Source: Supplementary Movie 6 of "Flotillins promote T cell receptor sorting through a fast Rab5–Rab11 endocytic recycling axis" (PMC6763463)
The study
The authors use live imaging, photoactivation and optogenetics in Jurkat T cells, a human T cell line, to study how internalised T cell receptor is sorted through endosomes and returned to the cell surface. Cells sit on glass coated with activating anti-CD3 and anti-CD28 antibodies.

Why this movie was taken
It tests the optogenetic tool. Four wild-type cells are shown side by side, left to right: mCherry-Rab11a, CIB1-FuGeneRed-Rab11a, mCherry-Rab5, CIB1-FuGeneRed-Rab5 (by the labels; the written description says Rab11a for the last). Magenta is the tagged Rab, marking Rab11a (recycling) or Rab5 (early/sorting) endosomes. All cells also express Cry2clust, which oligomerises and binds CIB1 in blue light, and TCRζ-PSCFP2; neither is imaged. The mCherry-Rabs lack CIB1 and are controls. Whole cells receive 488 nm light in repeated cycles. Confocal; stated as 30 s intervals, 11 frames, though the file seems to hold about 22 distinct images. Labels give z = 0 µm, except 1 µm for CIB1-Rab11a. No clock or scale bar known.

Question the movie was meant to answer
Does blue light change the number, brightness or distribution of Rab11a or Rab5 endosomes in CIB1-tagged cells compared with controls?

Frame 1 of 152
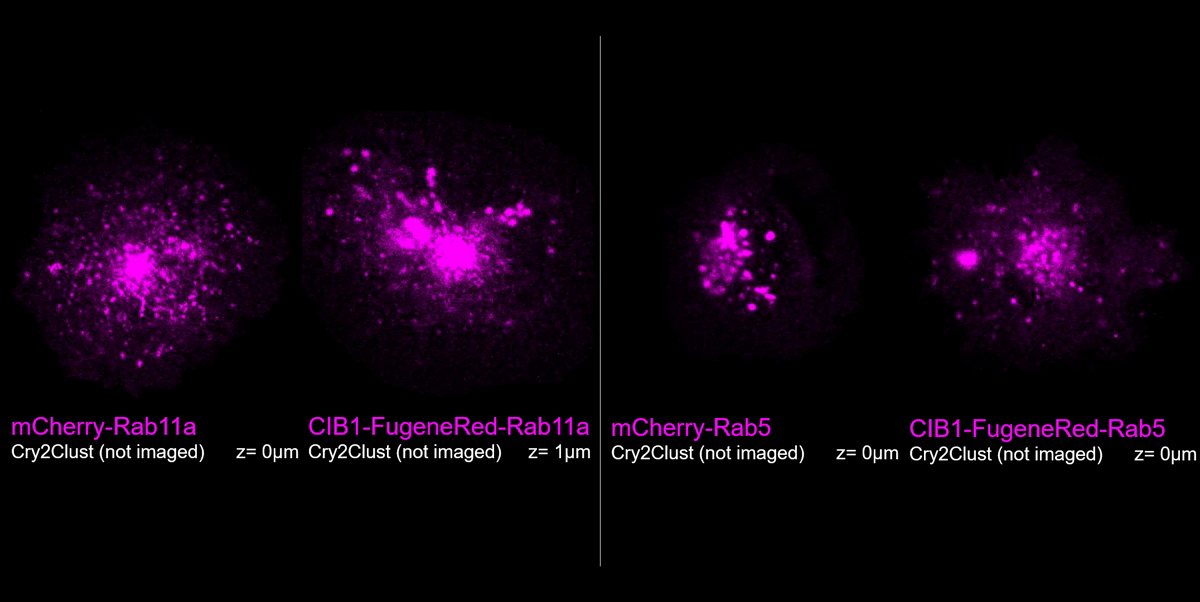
These Jurkat T cells have spread on anti-CD3/anti-CD28 glass, which stands in for an antigen-presenting cell. Triggered T cell receptor is internalised into Rab5 early endosomes, where cargo is sorted; part of it returns to the surface through Rab11a recycling endosomes. In activated T cells the centrosome usually moves toward the contact, and microtubule motors gather recycling membranes around it. The tool exploits this membrane address: blue light makes Cry2clust oligomerise and bind CIB1, so Rab-coated vesicles carrying CIB1 should be crosslinked and their traffic hindered, while mCherry-Rabs should not respond.

At the start, Rab11a in the control is concentrated in one central hub, probably pericentrosomal, with many small carriers scattered out to the cell edge. The CIB1-Rab11a cell holds two dense central masses and several bright outlying vesicles, some already grouped, with fewer fine carriers; its higher focal plane or expression level could contribute. Control Rab5 marks a compact group of large endosomes, whereas CIB1-Rab5 marks a cluster of smaller ones plus one bright outlying body. Clumps in the first frame cannot be credited to light, since whether it precedes illumination is not stated. Each cell is therefore best judged against its own starting state.

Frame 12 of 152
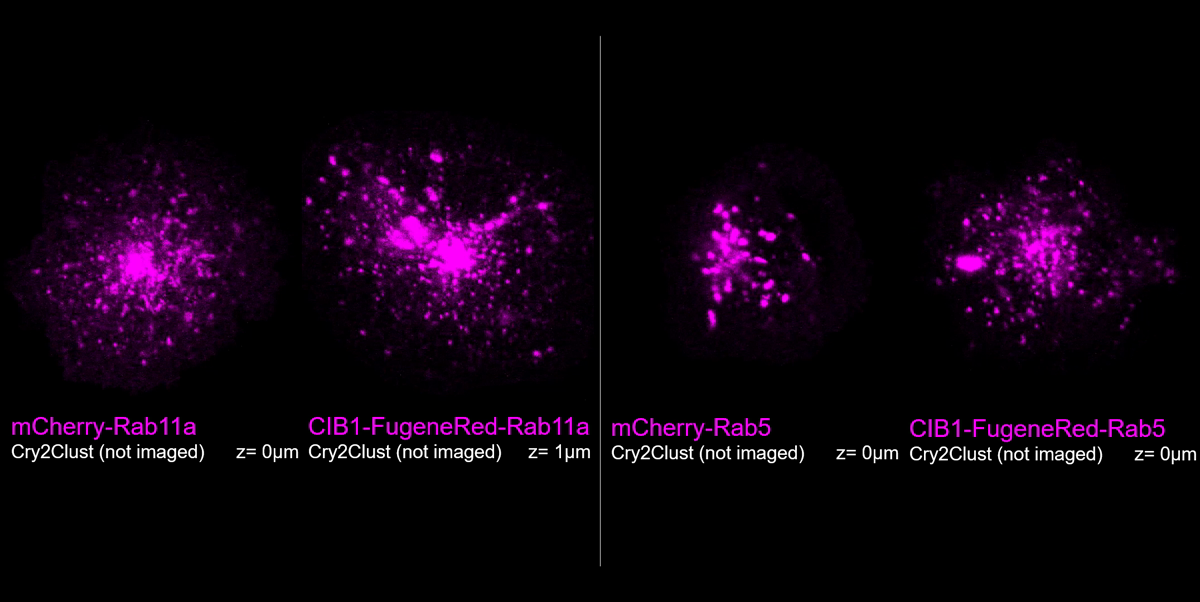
Blue light has probably engaged the tool: in both CIB1-tagged cells, Rab that was faint and dispersed is now gathered into discrete puncta within one imaging step, stated as 30 s. Resolvable puncta rise by about half or more in each, and the haze at the cell margin falls by about a third for CIB1-Rab11a and nearly a half for CIB1-Rab5, while each cell's total signal stays within about 2%. Rab is therefore being redistributed rather than bleached. CIB1-Rab11a gains spots around its two persisting central masses and out to the periphery; CIB1-Rab5 gains them out to its edge, and its outlying body enlarges slightly. Elsewhere CRY2clust forms clusters within seconds of a blue pulse [PMC5482817], so the speed fits. Its oligomers could be crosslinking vesicles too small to resolve or co-clustering cytosolic Rab; the label cannot separate these.

Control Rab11a keeps its hub, haze and fine scatter. Control Rab5 endosomes spread apart and also brighten, but without losing haze and with a rise in total signal, as if more had entered the focal plane. The first frame therefore probably shows little light effect. CIB1-Rab11a vesicles grouped at the periphery have rearranged into a line toward the hub, perhaps along a microtubule, so transport had not stopped throughout this interval.

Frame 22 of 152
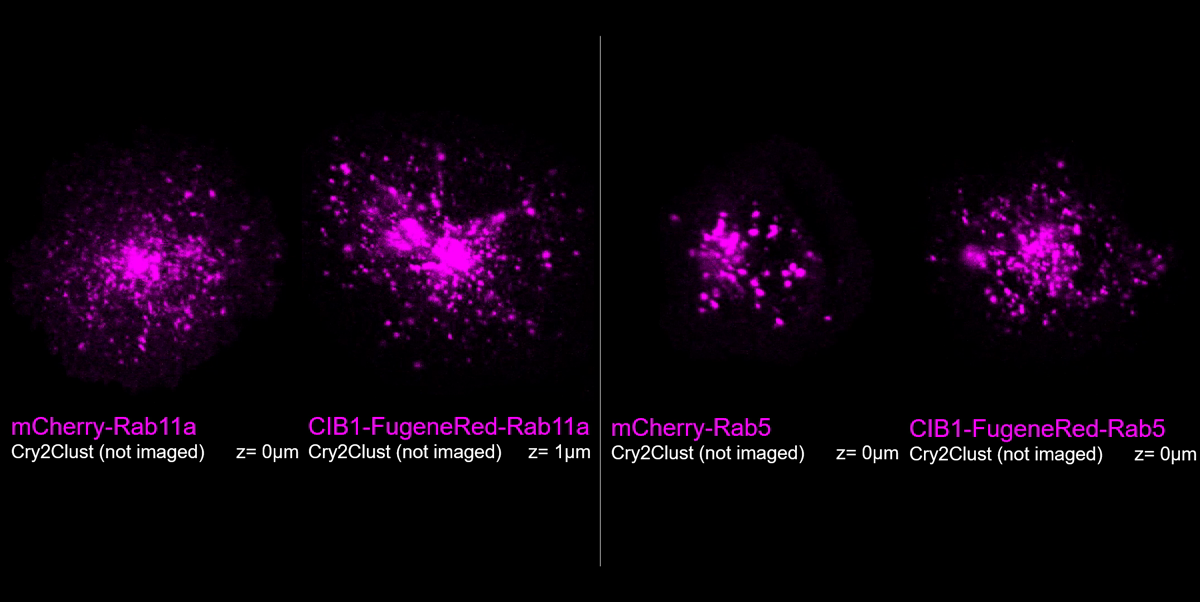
Light keeps draining dispersed Rab in the CIB1 cells without freezing the endosomes. The haze at the cell margin falls by a further 40 to 45% in both, against about a tenth in either control, while the number, size and combined brightness of CIB1 puncta hold nearly steady. Capture by Cry2clust oligomers probably continues, but it no longer makes many new puncta; bleaching of the faint pool could add to the loss. CIB1-Rab5's outlying body dims and blurs in two steps, probably drifting out of the focal plane or loosening, so its earlier enlargement is weak evidence for crosslinking.

CIB1-Rab11a keeps its two central masses and separate puncta, but several large peripheral vesicles have shifted or broken into smaller spots, and the line toward the hub is less continuous. Some carriers therefore remain mobile, and light has not yet drawn everything into one aggregate.

Control Rab5 endosomes rearrange extensively; several now touch in a small group away from the main cluster, probably through ordinary tethering or chance encounter. Grouping alone therefore does not prove a light effect. Control Rab11a retains its hub while its small carriers reshuffle, including a short file leading away from the hub, suggesting continued microtubule transport.

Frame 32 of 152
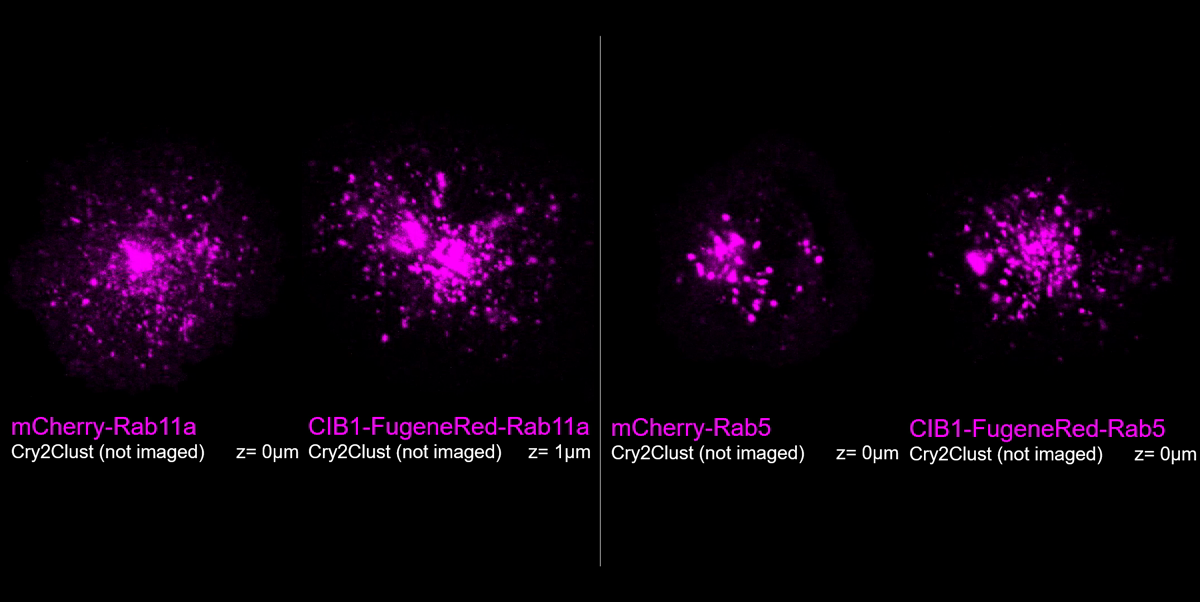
Light-treated endosomes still move, but more of CIB1-Rab5's now stay where they were. Outside its dense centre, about a third of its puncta have a counterpart in the same place 30 s later, roughly twice the chance rate, whereas control Rab5 endosomes match no better than chance. Persistent Cry2clust links could restrain them, although these endosomes also started smaller and more numerous. In control Rab5 the small touching group separates while endosomes leave, reappear and regroup below the main cluster, which supports a chance encounter or brief tethering.

CIB1-Rab5's outlying body returns bright and compact, so its earlier dimming was probably focal drift rather than loosening. Puncta in the cell's opposite extension fade at the same time; a tilt or focus change could explain both, so inward collection is unproven.

CIB1-Rab11a's two masses become smaller and more granular, with many puncta close around them and fewer bright ones at the edge; an elongated cluster appears above them. Vesicles are probably being regrouped rather than fused into one aggregate, and the haze thins again in both CIB1 cells. Control Rab11a retains a compact hub and fine carriers, while its short file disperses.

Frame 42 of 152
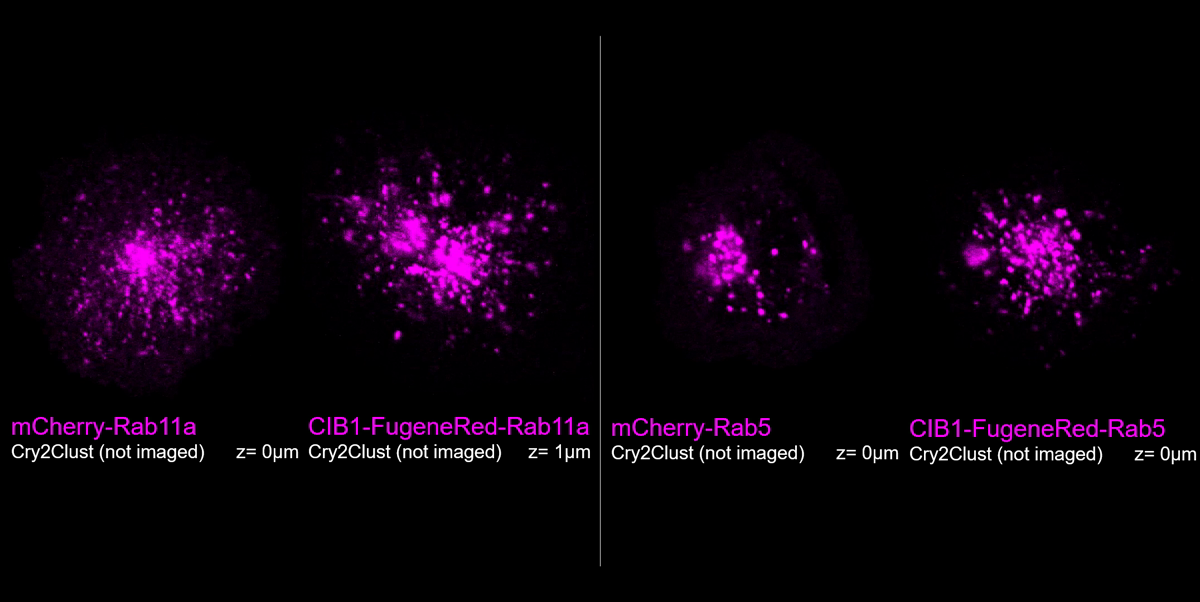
CIB1-tagged endosomes are consolidating, though they are still being remodelled. In the CIB1-Rab11a cell resolvable puncta fall by about a fifth in one interval while those that remain grow larger and lie closer to the two central masses. Cry2clust links joining vesicles would do this, although loss of faint peripheral vesicles through bleaching or focus would contribute. The elongated cluster above the masses nevertheless splits into separate puncta, so only some light-treated groupings endure. Vesicles on the side of the cell nearest the control gather into a patch with a thin process reaching outward, probably a recycling tubule or vesicles moving along a microtubule.

CIB1-Rab5 keeps separate puncta, fewer and on average somewhat larger, with combined brightness almost unchanged; this fits continued joining without wholesale fusion. Its outlying body dims and blurs again, most simply through focal movement.

Control Rab5 keeps about as many endosomes outside its cluster as before, but many are dimmer, so they have probably moved partly out of focus rather than inward. Control Rab11a retains its hub while scattered bright carriers give way to finer ones, some in radial files, suggesting microtubule traffic continues, although a focus shift could contribute.

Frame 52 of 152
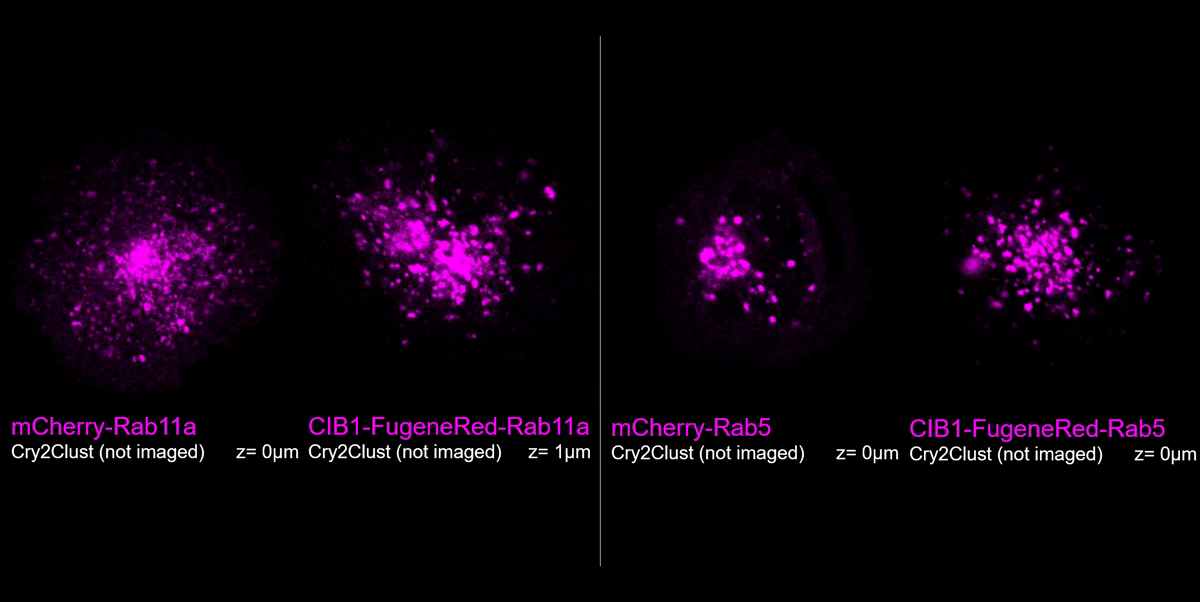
CIB1-Rab11a vesicles now lie more compactly around their two persisting central masses, again fewer and slightly larger, while control Rab11a shows no inward shift. The outward process seen earlier is gone, the patch beside it has loosened, and the isolated vesicle at the lower edge has disappeared. Cry2clust links could be holding vesicles that motors deliver to the centre, but loss of peripheral vesicles from the focal plane would look similar. One bright body appears at the opposite margin, so collection is incomplete and some membrane probably still moves. Control Rab11a keeps its hub and as many resolvable carriers around it as before.

Control Rab5 endosomes exchange places around the cluster without a net scatter; those outside it become slightly fewer. The central ones now appear as large, touching bodies, probably tethered or fusing as early endosomes normally do. CIB1-Rab5 retains many separate puncta, somewhat fewer, larger and brighter, so clustering is still building slowly. About a third again have a counterpart in the same place 30 s later, against little more than chance in the control. Its outlying body brightens and then dims again, which favours focal movement over assembly and disassembly.

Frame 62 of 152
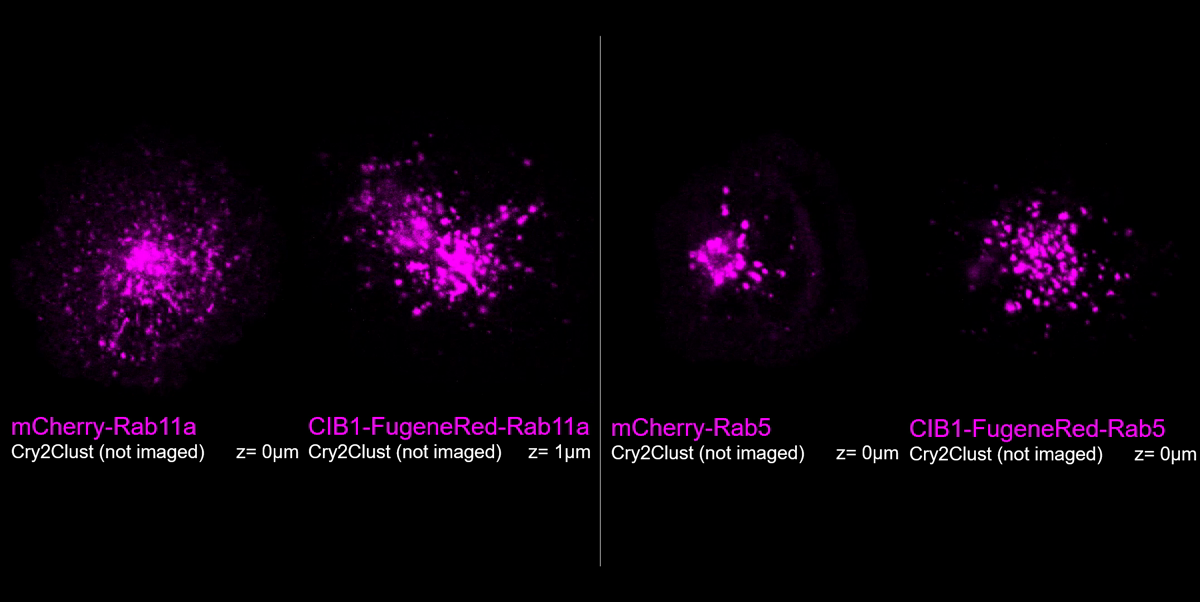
Control Rab5 endosomes gather inward over two steps. The scattered endosomes below the centre are mostly gone, and a dense cluster remains with short files above and beside it. Dynein drives nearly all long inward runs of Rab5 endosomes in other human cells [PMC3167862] and could do so here, although some may simply have left the focal plane. Gathering of this kind needs no CIB1. CIB1-Rab5 changes less: many separate puncta persist around its centre, a few now touching at its lower edge, while its outlying body fades again. Nearly twice as many of its outer puncta hold their place between images as chance would give, whereas control Rab5 stays near chance. Cry2clust links could be limiting their excursions, but this cell already held more, smaller endosomes.

In the CIB1-Rab11a cell, the mass nearer the control dims and becomes diffuse while the other stays bright. Its isolated marginal body is no longer there, and vesicles now form an arm reaching toward that side, so transport probably continues. Light-treated recycling membrane is therefore clustered unevenly, unless the dimmer mass has drifted out of focus. Control Rab11a keeps its hub, and an elongated carrier, probably a tubule or aligned vesicles, appears below it.

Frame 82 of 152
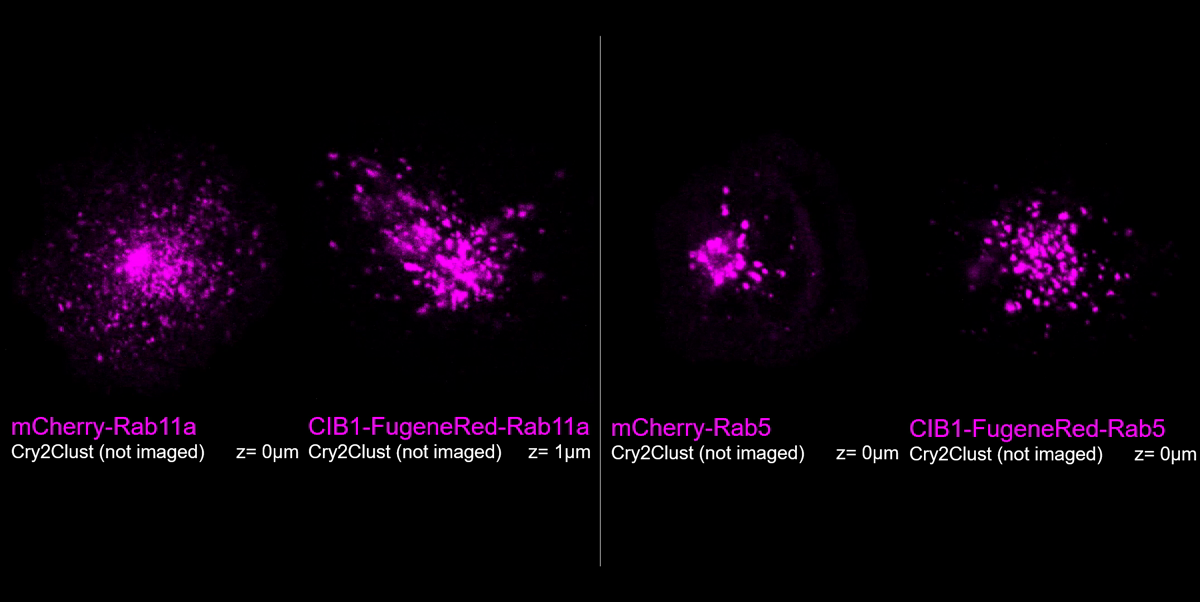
CIB1-Rab11a membrane is still being redistributed under light, so Cry2clust crosslinking has not immobilised the whole recycling compartment. On the side facing the control cell, vesicles first scatter, then appear in oblique files and short streaks running from the dimmer central mass toward the margin. This alignment suggests movement along microtubules, as single vesicles or small linked groups, although outward travel cannot be tracked directly. The brighter mass persists with touching puncta around it, while the arm on the opposite side becomes sparser. Clustering and motility therefore coexist in this cell.

Control Rab11a keeps its hub but loses the elongated carrier below it within one step, and many carriers there reshuffle, consistent with brief transport or departure from focus.

Both Rab5 cells are completely unchanged, including the previously mobile control endosomes. Their recording has probably ended with its last image held, so this is not evidence of light-induced arrest.

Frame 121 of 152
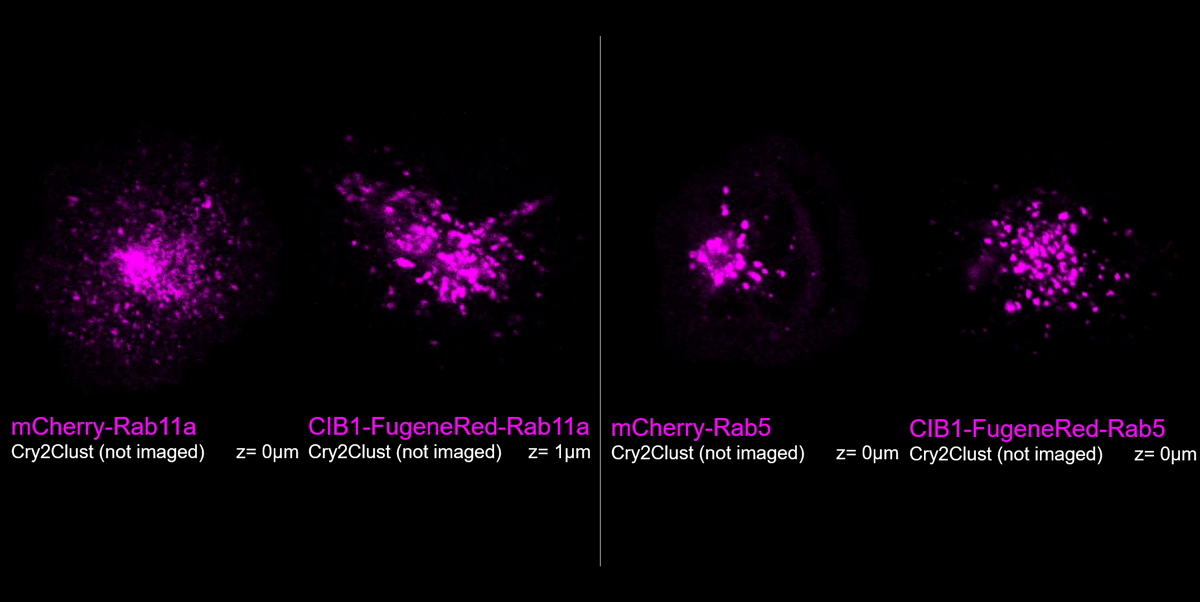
CIB1-Rab11a membrane rearranges once more in a single step, so clustering and traffic still coexist in the light-treated cell. On the side facing the control, the scattered marginal vesicles are mostly replaced by a loose group, with a faint curved strand between it and the dimmer central mass. On the opposite side, the bright puncta of the arm give way to a thin, straight, beaded process reaching outward, probably a tubule or small vesicles aligned on a microtubule. Both central masses persist, with separate bright bodies around them, which fits Cry2clust links that hold some membrane without capturing all of it.

Control Rab11a changes in the same step: its hub looks broader and many distinct outer carriers become finer or dimmer, through inward traffic or a small focus shift.

Both Rab11a cells are then unchanged through the rest of the interval, so their recordings have probably ended too; the Rab5 cells remain held. This stillness says nothing about transport arrest.

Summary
Jurkat cells spread on activating antibodies sort internalised T cell receptor through Rab5 endosomes and return part of it through Rab11a recycling membrane. The tool should let light-activated Cry2clust crosslink CIB1-tagged Rab vesicles. The two pairs play at different rates: Rab5 has eleven images, ending at frame 62 (5 min at the stated 30 s interval), and Rab11a has ten, ending at frame 92 (4.5 min). The same frame number is therefore not the same elapsed time in both pairs, and the later stillness is only held images.

At frame 1, Rab11a forms one central hub in the control and two masses in the CIB1 cell; Rab5 marks central endosome clusters. By frame 12, one 30 s step, both CIB1 cells convert dispersed signal into discrete puncta. The haze keeps draining through frame 42, and from about frame 22 the puncta become fewer, larger and more central. The CIB1-Rab11a masses turn granular, while files and processes keep changing to the end, so some transport probably continues. Control Rab11a keeps its hub and reshuffles its carriers; control Rab5 endosomes exchange places and gather inward late, by frame 62.

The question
Mostly yes for number and distribution, within one cell per condition. Resolvable puncta rise by about half or more in each CIB1 cell in the first step (frames 1 and 12) while total signal is unchanged, so Rab moves from the haze into puncta. They then decline in number but grow: mean size rises by about two thirds in CIB1-Rab11a (frames 12 to 92) and a third in CIB1-Rab5 (frames 12 to 56), whose combined punctate brightness stays nearly constant. Neither control makes this conversion; control Rab5 puncta also brighten early, but without losing haze.

CIB1-Rab11a puncta move inward by over a quarter in mean distance from the centre, against almost no shift in control Rab11a. The Rab5 distribution is less informative, because control Rab5 also gathers inward. Total brightness later falls by about 40 to 45% in both CIB1 cells, against about 24% in control Rab11a and 6% in control Rab5, so bleaching or focal loss may remove some faint outer puncta. With a different plane for CIB1-Rab11a, unequal starting states and no marked light onset, the movie supports clustering but does not prove vesicle crosslinking or blocked receptor recycling.

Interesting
First, the diffuse signal at the margin of both CIB1 cells falls by more than 80% by frame 42, while control Rab11a keeps about three quarters and control Rab5 about nine tenths. Light may be capturing cytosolic Rab, not only joining vesicles, which could disturb Rab cycling. I am confident of the loss, less so of the cause. Quantified z-stacks, a dark control and a membrane-binding-deficient CIB1-Rab would test it.

Second, CIB1-Rab5 endosomes hold their places. Outside the centre, about 30% of puncta have a counterpart in the same spot 30 s later, up to twice chance, whereas control Rab5 stays near chance; the CIB1-Rab11a effect is weaker. Links between vesicles may act as a drag on motors. Confidence is moderate, because crowding and vesicle size differ between cells. Tracking at one frame per second before and after light in the same cell would test it.

Third, the CIB1-Rab11a masses become granular instead of compacting, and linear arms still form (frames 42 to 92). Linked vesicles may remain separate and attached to motors. Confidence is moderate for the change and low for the mechanism. Electron microscopy, labelled microtubules and nocodazole would help.

